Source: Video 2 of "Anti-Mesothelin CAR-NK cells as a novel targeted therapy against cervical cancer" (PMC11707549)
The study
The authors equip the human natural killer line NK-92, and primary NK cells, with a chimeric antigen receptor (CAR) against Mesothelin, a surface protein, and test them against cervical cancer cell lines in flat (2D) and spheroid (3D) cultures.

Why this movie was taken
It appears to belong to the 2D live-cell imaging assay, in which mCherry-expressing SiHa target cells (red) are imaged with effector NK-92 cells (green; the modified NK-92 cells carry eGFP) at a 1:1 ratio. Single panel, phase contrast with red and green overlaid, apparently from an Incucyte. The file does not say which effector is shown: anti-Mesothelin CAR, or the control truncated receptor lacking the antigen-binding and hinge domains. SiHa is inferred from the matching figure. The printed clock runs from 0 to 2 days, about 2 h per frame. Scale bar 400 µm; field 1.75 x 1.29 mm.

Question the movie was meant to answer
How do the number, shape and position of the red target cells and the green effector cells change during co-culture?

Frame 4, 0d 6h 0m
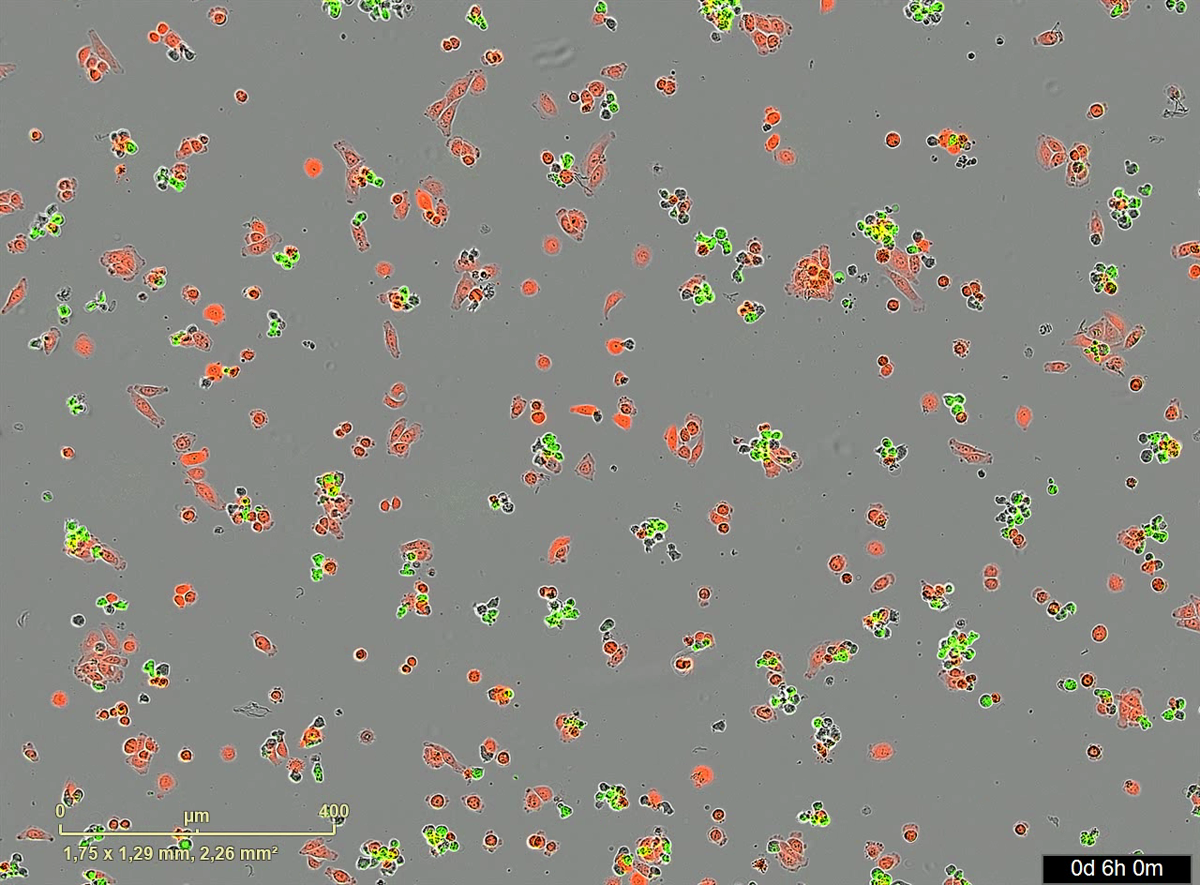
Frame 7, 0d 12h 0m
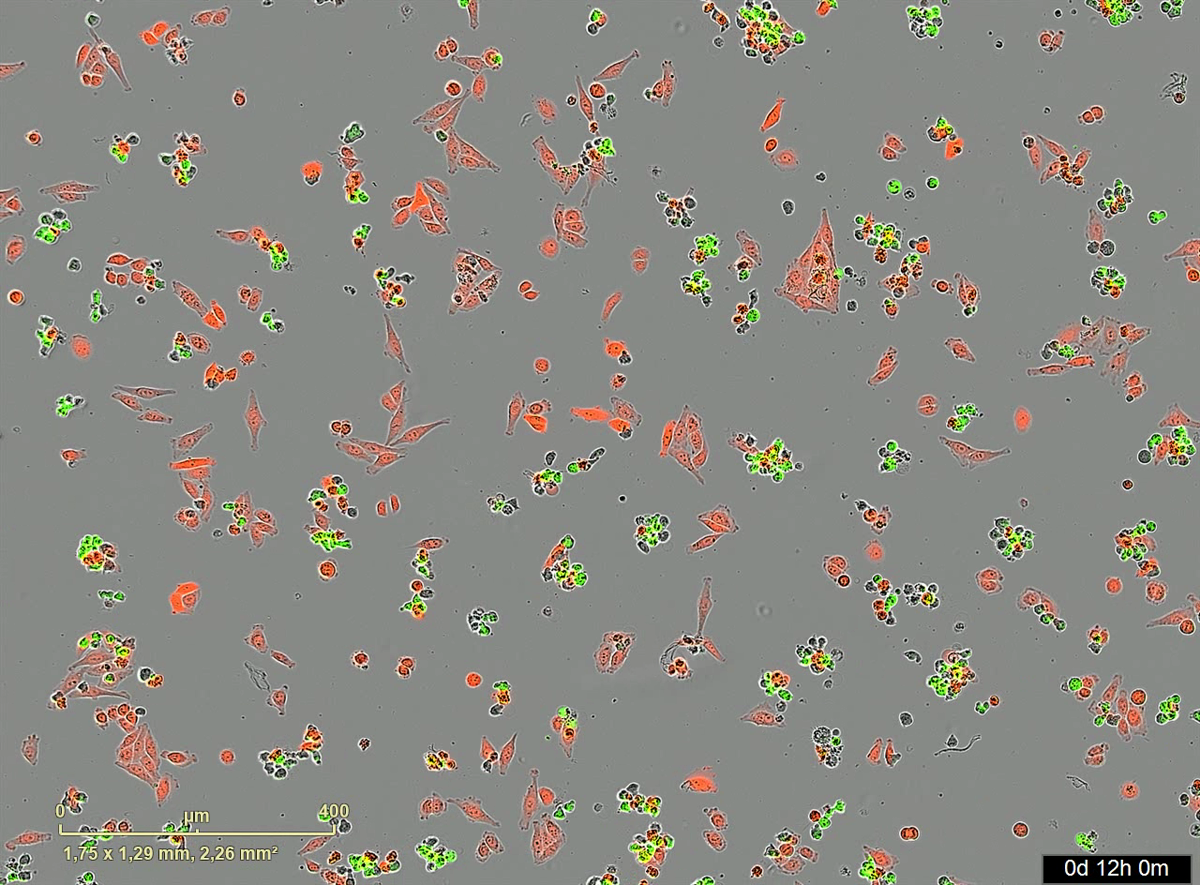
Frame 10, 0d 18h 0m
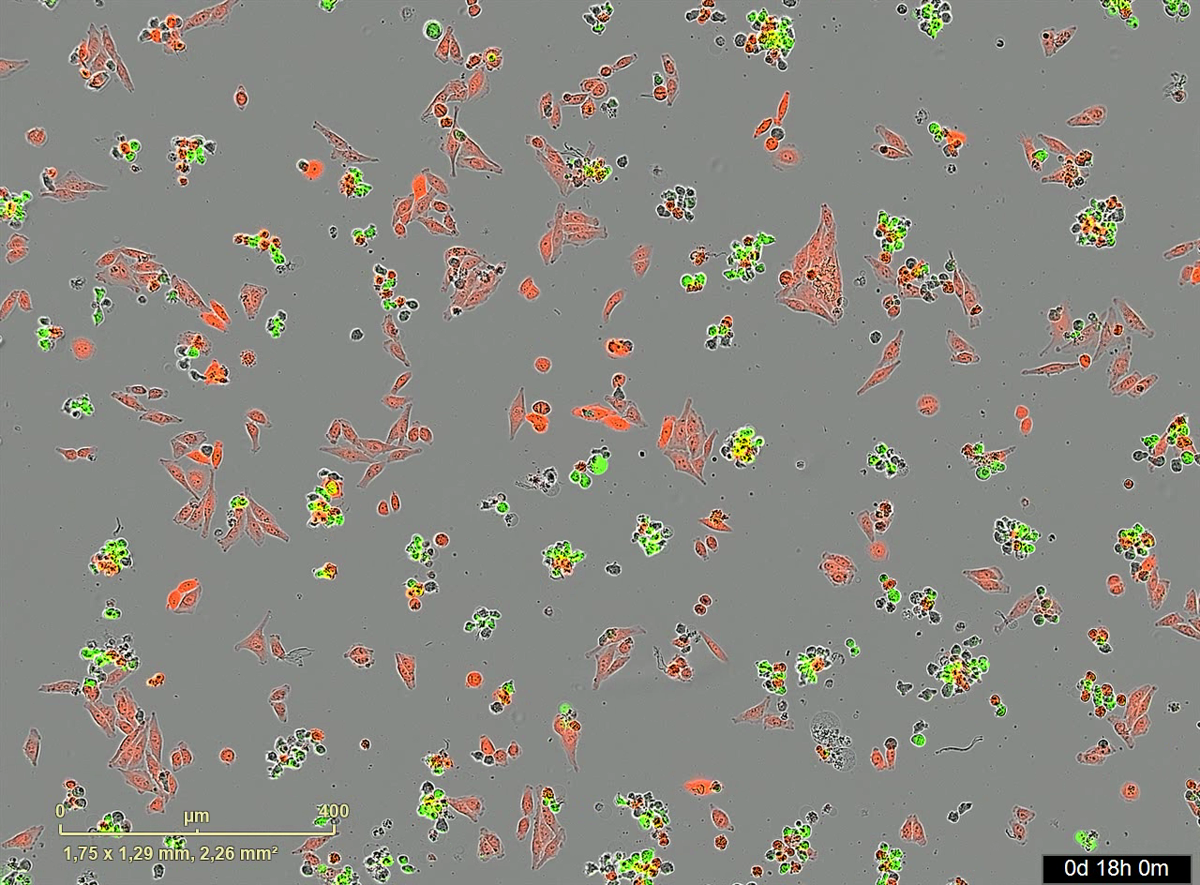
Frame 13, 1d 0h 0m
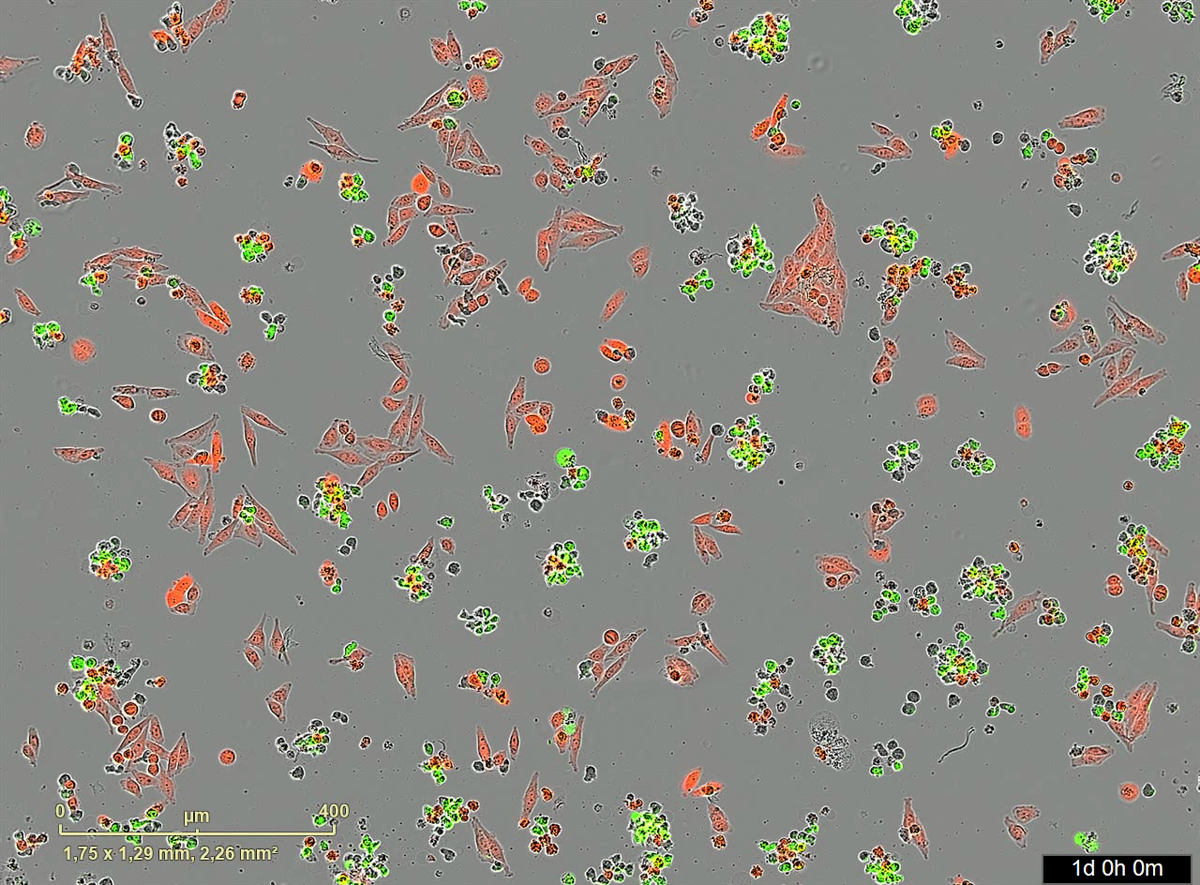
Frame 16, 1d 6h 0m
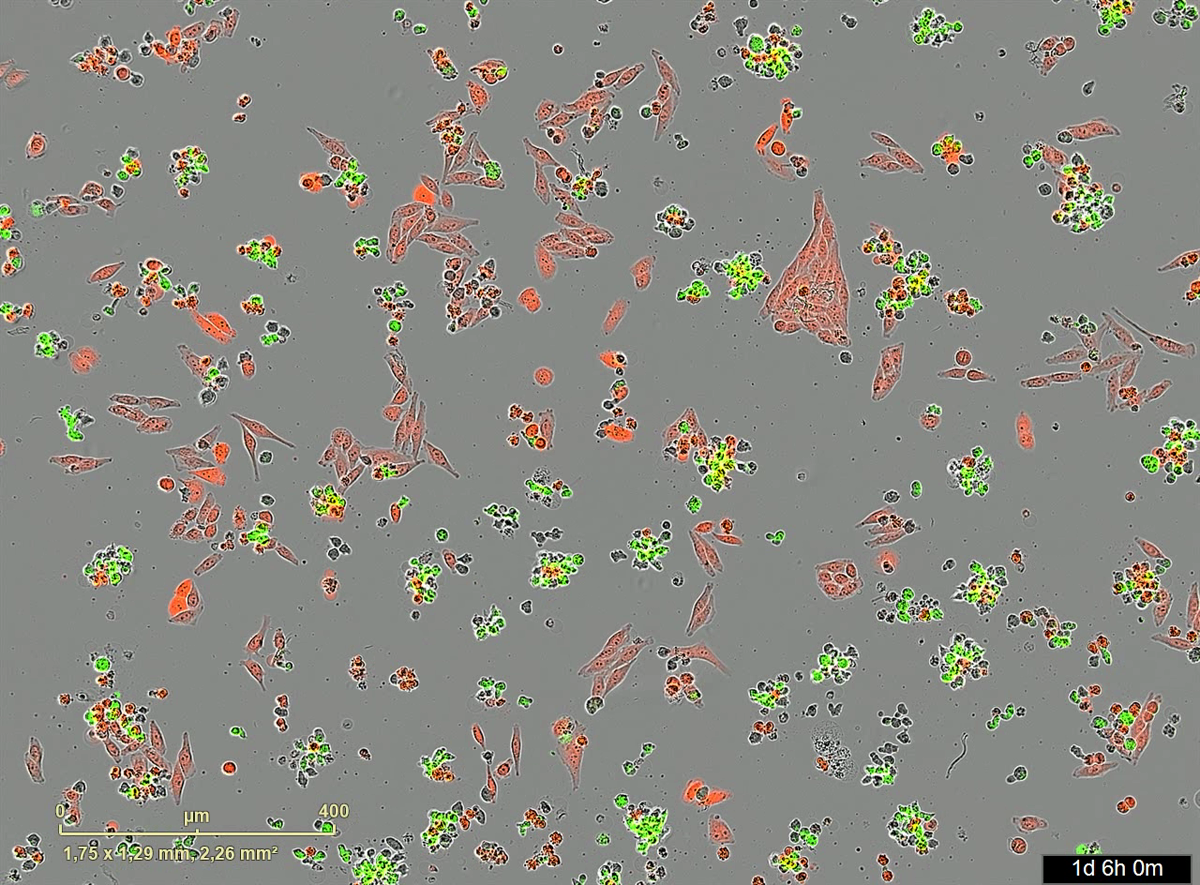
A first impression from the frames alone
Killing may need several effectors at once: sparse contacts are tolerated, clumps are lethal. Seen: SiHa cells near the centre and on the strand stay spread for many hours with one or a few small NK-like cells on them, whereas the broken colony, the triangular colony and the tight island collapse within a few hours of a clump arriving. The strongly mCherry-positive cells near the centre are also overrun when a clump reaches them between 1d 18h and 1d 22h. Established: sublethal cytotoxic hits can add up in other killer-cell systems. Inference: SiHa cells may repair isolated hits and die when hits arrive faster than repair. Clump cells are also brighter for eGFP, so effector density and receptor level are confounded, and clumps can hide live targets.

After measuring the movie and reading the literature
One killer cell sometimes suffices; clumping not required
In this one film, two neighbouring tumour cells were each destroyed with only one engineered killer cell visibly attached, so a clump is not always needed, although the data cannot exclude that killers help each other.

The first reader proposed that SiHa cells survive isolated NK contacts and die when several effectors strike together. The test this needs, death hazard per target against attached effectors, could not be run: cells in clumps overlap, and no damage reporter exists. What follows is weaker evidence from one field.

The supplement lists four 2D movies; matching green signal to that list makes this one CAR NK with antigen-positive targets, by inference.

Part of the observation is there. At 3 of 3 named sites, spread SiHa cells carried a few NK-like cells for hours. But of four clump-on-colony sites followed, one, the triangular colony, clearly went from intact to rounded within 6-8 h of a clump landing. The bottom-left colony grew beside a clump before being lost later, the tight island was breaking up before the bright clump was on it, and the left trio kept spread cells for 8 h. The central bright cell was overrun, not shown to die.

Against a strict requirement, both cells of one isolated pair were lost with a single green NK visible on each: the first between frames 13 and 15, the second blebbing at 18 after contact from 15. That it was the same NK, and that none came between 2 h frames, is inferred. This is two cells at one site.

Measurement settles less. Pixel-scale loss near effectors is as steep with unmodified NK, so it mostly reports covering. At colony scale, collapse over 6 h at loads above 0.5 was 13-24% in the CAR movie and 3-5% with unmodified NK. Within the CAR movie it was not monotone with starting load, though it rose with end load. The 6 h fit prefers a linear hazard to a constant one, but its exponent interval (0.1 to about 60) includes strong cooperation. The 8 h fit is saturating (0.16), with load barely better than constant. Green-rich neighbourhoods lost more target pixels at low load, favouring effector quality; the tile fits did not.

Clumping alone was not lethal where inspected: unmodified NK on growing colonies, two regions, and CAR NK on knockout targets, one region.

The best reading is ordinary: antigen-dependent killing by unequal effectors, one sometimes sufficing, many contacts unproductive. The cause of the failed contacts is untested. The paper plots bulk loss at several E:T ratios; Figure 4B was read only through caption and text. Additive sublethal killing and cooperation are published for T cells, and unequal NK-92MI killers for MCF7. No new principle remains.

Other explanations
1. Several effectors required at once, with repair of isolated hits (the first reader's claim). For: 3 of 3 tolerated-contact sites; T-cell precedent. Against as a requirement: 2 of 2 single-effector kills; 1 of 4 clump sites clearly fits; no exponent above 1 favoured, though the 6 h fit cannot exclude it. As a strict requirement about 3%; as a contributor about 13%.
2. Effector quality (eGFP/CAR level) as main cause. For: lone killer is bright green, tolerated cells mostly dim; green-rich pixels are lost more often at low load. Against: no gain from separating green and dim at tile scale, 6 h coefficients 0.042 green and 0.099 dim. Mask size and overlay scaling confound both. About 14%.
3. Covering and segmentation. For: same pixel slope with unmodified NK; unmodified tiles also lose visible area at load 4-8 (median log2 -0.36). Against: rounded red bodies and lost spread cells are visible in the CAR movie. Main cause of the pixel-scale effect; about 8% for the colony-scale effect.
4. Reverse causation: effectors gather on dying targets. For: tight island; end load tracks collapse more cleanly than starting load. Against: triangular colony intact when the clump landed. About 5% as sole cause; likely contributor.

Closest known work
Nearest opened: PMC8410835 (passages read): CTL kill solid-tumour cells by adding sublethal hits; >90% of successful B16F10 kills preceded by 2-9 CTL encounters; damage half-life 56.7 min. Same: the proposed idea. Differs: CTL, hit reporters, 3D collagen.
PMC9166723 (passages read): spheroid fragmentation against CTL number, cooperation inferred. Same: the proposed test. Differs: CTL, 3D, many replicates, a cooperative result.
PMC5562680 (passages read): NK-92MI on MCF7; potential serial killers about 10%, target deaths linked to more killing nearby. Differs: no CAR.
PMC13265450 (passages read): Mesothelin CAR-NK-92 on SKOV3, attachment and killing times; I saw no contacts-per-target dose.
PMC1828617 (abstract only): activated NK cells serially kill about four targets, most contacts lytic.
Left as new: only that the same questions can be seen, unresolved, for CAR NK-92 on SiHa; no new principle.

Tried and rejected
Pixel-level loss near effectors: rejected as a death measure because unmodified NK give the same slope. First masks called spread colonies rounded, re-tuned in a check and checked by eye on three crops only. Two scripts failed and were redone. Counting rounded red objects as effectors blurs the relation, since they mix dead targets, mitoses and NK over red. Effector units are area-based and undercount NK on red cells. eGFP was not read quantitatively; the overlay is display-scaled. Bootstrap used 60 spatial resamples. Videos 5-6 (3D spheroids by the supplement) were not opened.

